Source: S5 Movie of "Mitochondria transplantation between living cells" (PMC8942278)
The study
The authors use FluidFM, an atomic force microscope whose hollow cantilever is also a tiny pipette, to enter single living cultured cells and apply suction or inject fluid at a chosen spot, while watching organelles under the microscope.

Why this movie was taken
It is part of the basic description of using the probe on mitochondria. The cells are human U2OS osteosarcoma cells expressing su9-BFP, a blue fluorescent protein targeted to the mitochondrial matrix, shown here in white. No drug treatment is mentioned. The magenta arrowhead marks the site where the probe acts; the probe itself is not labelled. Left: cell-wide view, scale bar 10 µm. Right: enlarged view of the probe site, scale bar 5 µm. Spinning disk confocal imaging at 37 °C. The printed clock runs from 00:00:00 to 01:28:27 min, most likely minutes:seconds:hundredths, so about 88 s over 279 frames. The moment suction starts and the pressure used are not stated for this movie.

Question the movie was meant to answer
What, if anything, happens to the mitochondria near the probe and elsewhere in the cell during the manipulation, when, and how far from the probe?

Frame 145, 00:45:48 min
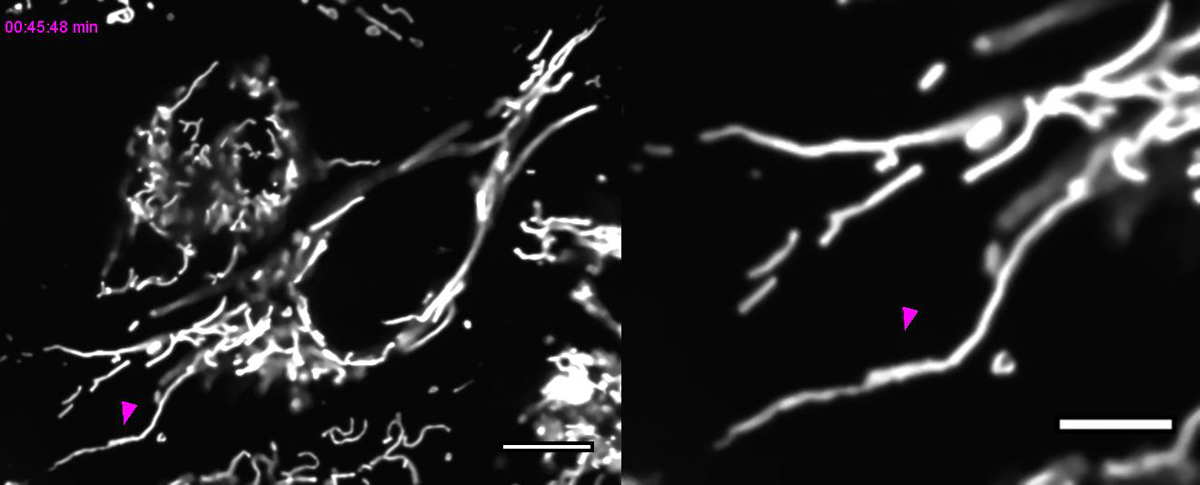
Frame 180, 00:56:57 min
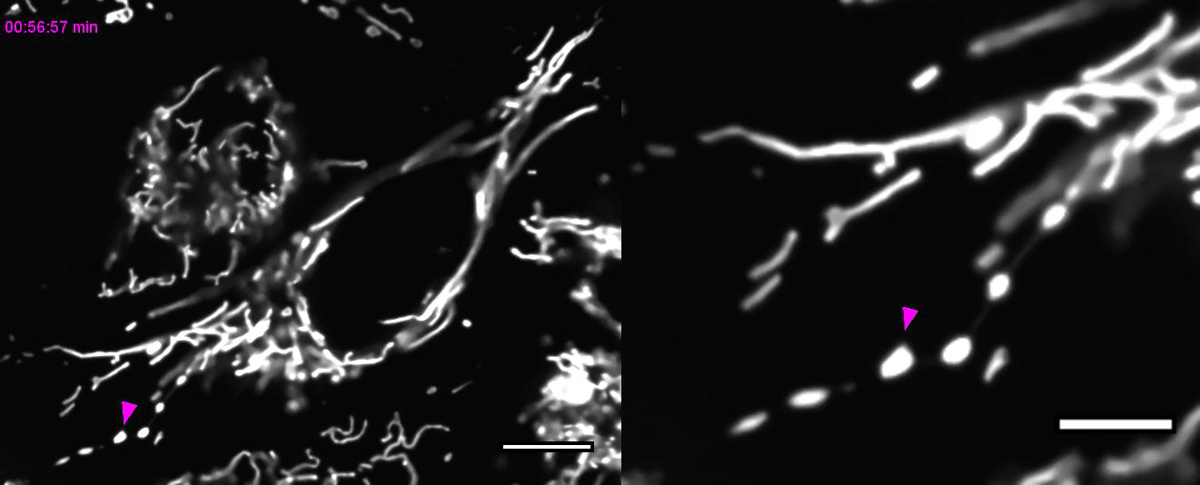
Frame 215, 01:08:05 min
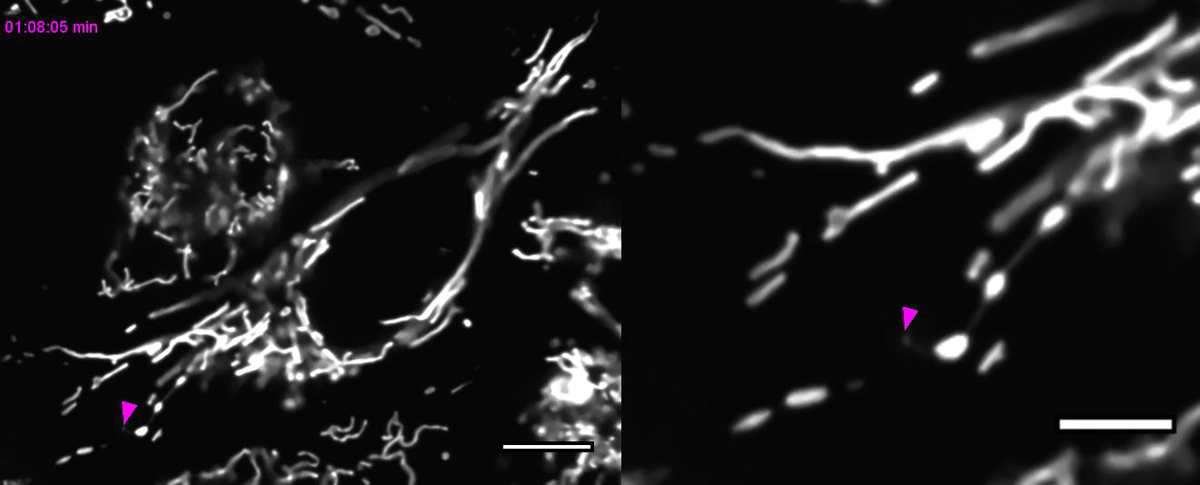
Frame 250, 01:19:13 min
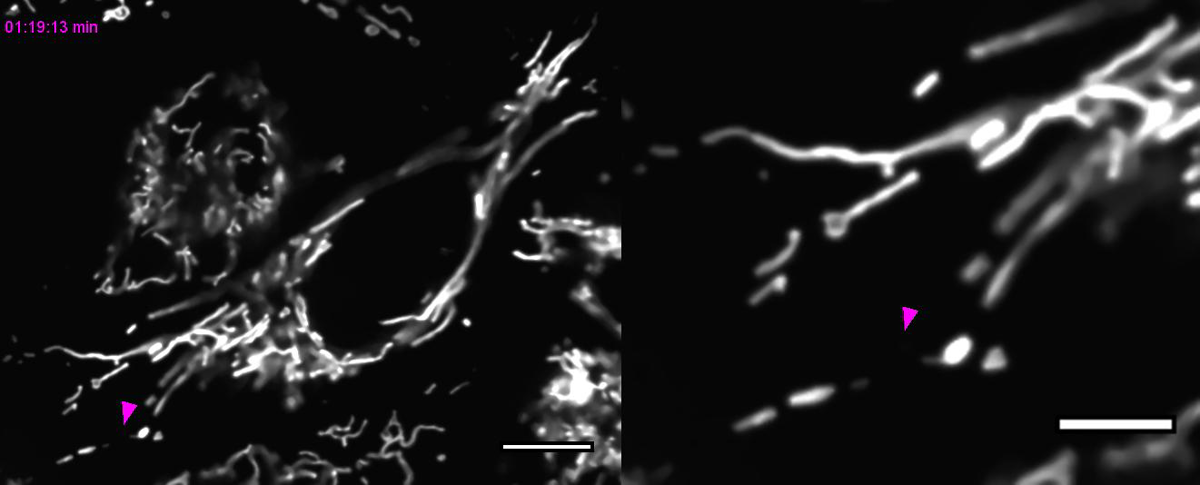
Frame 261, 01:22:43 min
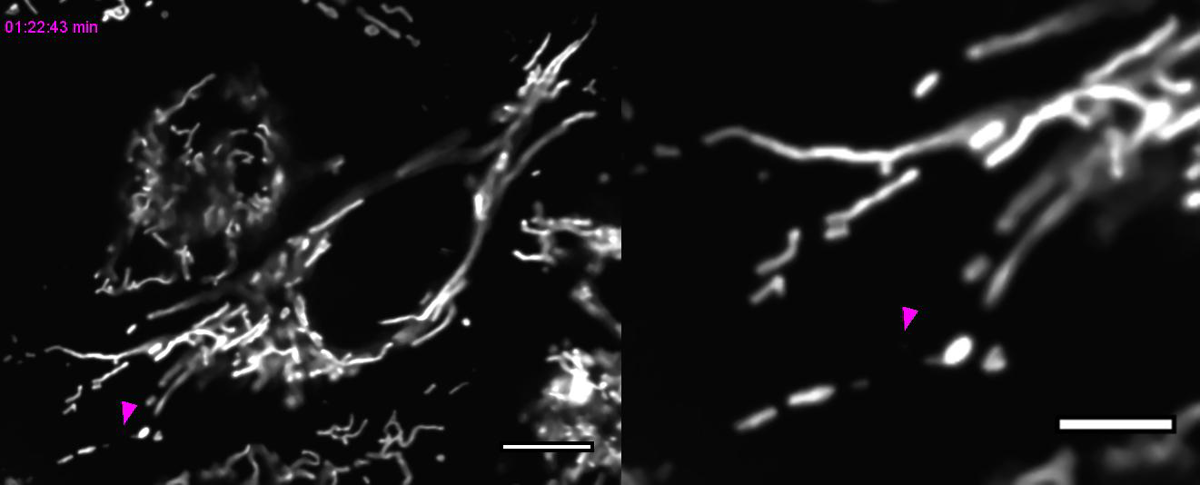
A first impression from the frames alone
The probe bead may empty partly into its neighbouring bead, not only into the probe. Seen: the bead at the arrowhead shrinks at a nearly fixed position over about 8-11 s, while the adjacent nucleus-side bead lengthens and looks larger and brighter in the contact sheets. The notes read this as aspiration. Established physics: connected beads under tension can coarsen, the smaller draining through the thread into the larger. Inference: some of the lost matrix could have moved along the mitochondrion. The last signal beside the arrowhead still favours some uptake. The amount taken up is therefore unknown.

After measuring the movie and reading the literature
Probe bead mostly sucked up; sharing unproven
In one filmed cell, the mitochondrial bead under a suction probe disappears, most likely into the probe, while the bead beside it grows by only about 4%, too little for it to have received most of the lost contents.

What cannot be tested comes first. The beads are clipped at white in both panels, so the matrix in them cannot be summed, and the amount in the probe was not measured. What follows is one event in one cell.

Near the probe, a mitochondrion had gathered into beads joined by faint threads. The bead at the arrowhead then disappeared: 904 px at frame 180, 404 at frame 200, none at 215. It did not stay still but moved toward the arrow tip, where its last spot was seen. A faint glow, about one grey level, grew around the tip and vanished abruptly at frame 236. I infer that this was labelled matrix in the probe above the focal plane. The paper gives stronger evidence: Fig 2E is this same cell, and it shows su9-BFP in the cantilever afterwards.

The neighbour did lengthen, but its area rose only 4.3% and later stood 1.1% above the start. Enlarging its real image shows that half of the lost volume would have made it about 38% larger, and a tenth about 9% larger. A large transfer by volume is therefore unlikely. Transfer seen only as brightness is less tightly limited, up to about 30% at the most permissive threshold.

A small transfer is undecided. In its favour, most other tracked mitochondria faded, while the neighbour ranked 2nd of 7 at one threshold and 1st of 10 at another. Against it, the bead on the far side grew as much at the lower thresholds, the gain mostly reversed, and the thread beyond the neighbour brightened as much as the one leading to the probe bead. The far-side bead belonged to the same tubule, so it is not a fully independent control. The probe bead also began as the larger of the two, whereas joined droplets of equal tension usually drain from smaller to larger (established physics).

In S4, one bead vanished at the arrowhead while the nearest measured bead shrank, but a thread joining them was not shown. S6 and S7 offered no measurable case.

The best reading is ordinary extraction, as the authors report, with a possible leak of about 5-10% into the neighbour. The nearest paper is the source itself; the passages read in three others do not report such a leak. The authors' 16-bit stacks could settle it.

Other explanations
1. Large drainage into the neighbour (over 30%): about 5%. For: a connecting thread, whose dimmest point rises from about 5 to 12 grey levels in frames 190-214. Against: the size budget, initial size order and Fig 2E. The neighbour's other thread brightened about equally (6 to 15), so brightening is not specific.
2. Minor transfer (about 5-15%) alongside aspiration: about 35%. For: the +4% gain coincides with the loss, and the neighbour ranks 1st or 2nd among tracked objects. Against: the gain mostly reverses, and the far-side bead grows as much.
3. Shape, tilt or focus change without meaningful transfer: about 55%. For: lengthening as width falls from its frame 186-195 peak, reversal, similar growth of the far-side bead. Against: an unconnected fragment did not show it (-3.4%).
4. Neighbour fed by the upper bead instead: about 5%. The upper bead falls 410 to 385 px (frames 184-208), within general fading.
5. The probe bead only left focus, without uptake: about 5%. It stays sharp while shrinking, and label was found in the cantilever.
Rivals 1-3 concern the neighbour and overlap with aspiration; they are not a single sum.

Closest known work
Nearest: PMC8942278 (source, opened). Same event, same cell, reported as extraction of one mitochondrion with label in the cantilever. Left as new: only an unproven small leak into the neighbouring bead.
PMC13627768 (review, opened in passages): tension-driven mitochondrial pearling and nucleoid redistribution; no match for FluidFM, aspiration or coarsening.
PMC10998583 (opened in passages): tensile force pulls thin tubules that can exclude matrix; no suction.
PMC5679753 (opened in passages): AFM pressure constricts matrix and triggers fission; no aspiration in the passages read.
PMC3981180 (title seen in search, not opened): contiguous mitochondria without matrix protein exchange.

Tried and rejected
Integrated bead intensity as mass: rejected, clipped at 255 in both panels. Blurred-ellipse fits: size, amplitude and blur trade off, large residuals. Thread brightening as proof of flow: the other thread brightened too. Fading-corrected area as proof of transfer: mixes bleaching and focus. All-object comparison: high thresholds penalise dim objects, so ranks at 120 and 200 are less comparable; one listed object is the scale bar and was left out. A check failed on import; part of a check returned nothing and was redone in a check. The clock's 9.5 s for the loss looks longer than the Fig 2E panel times suggest; unresolved. My first version called the idea 'not supported'; a check made me soften this to 'cannot tell'.

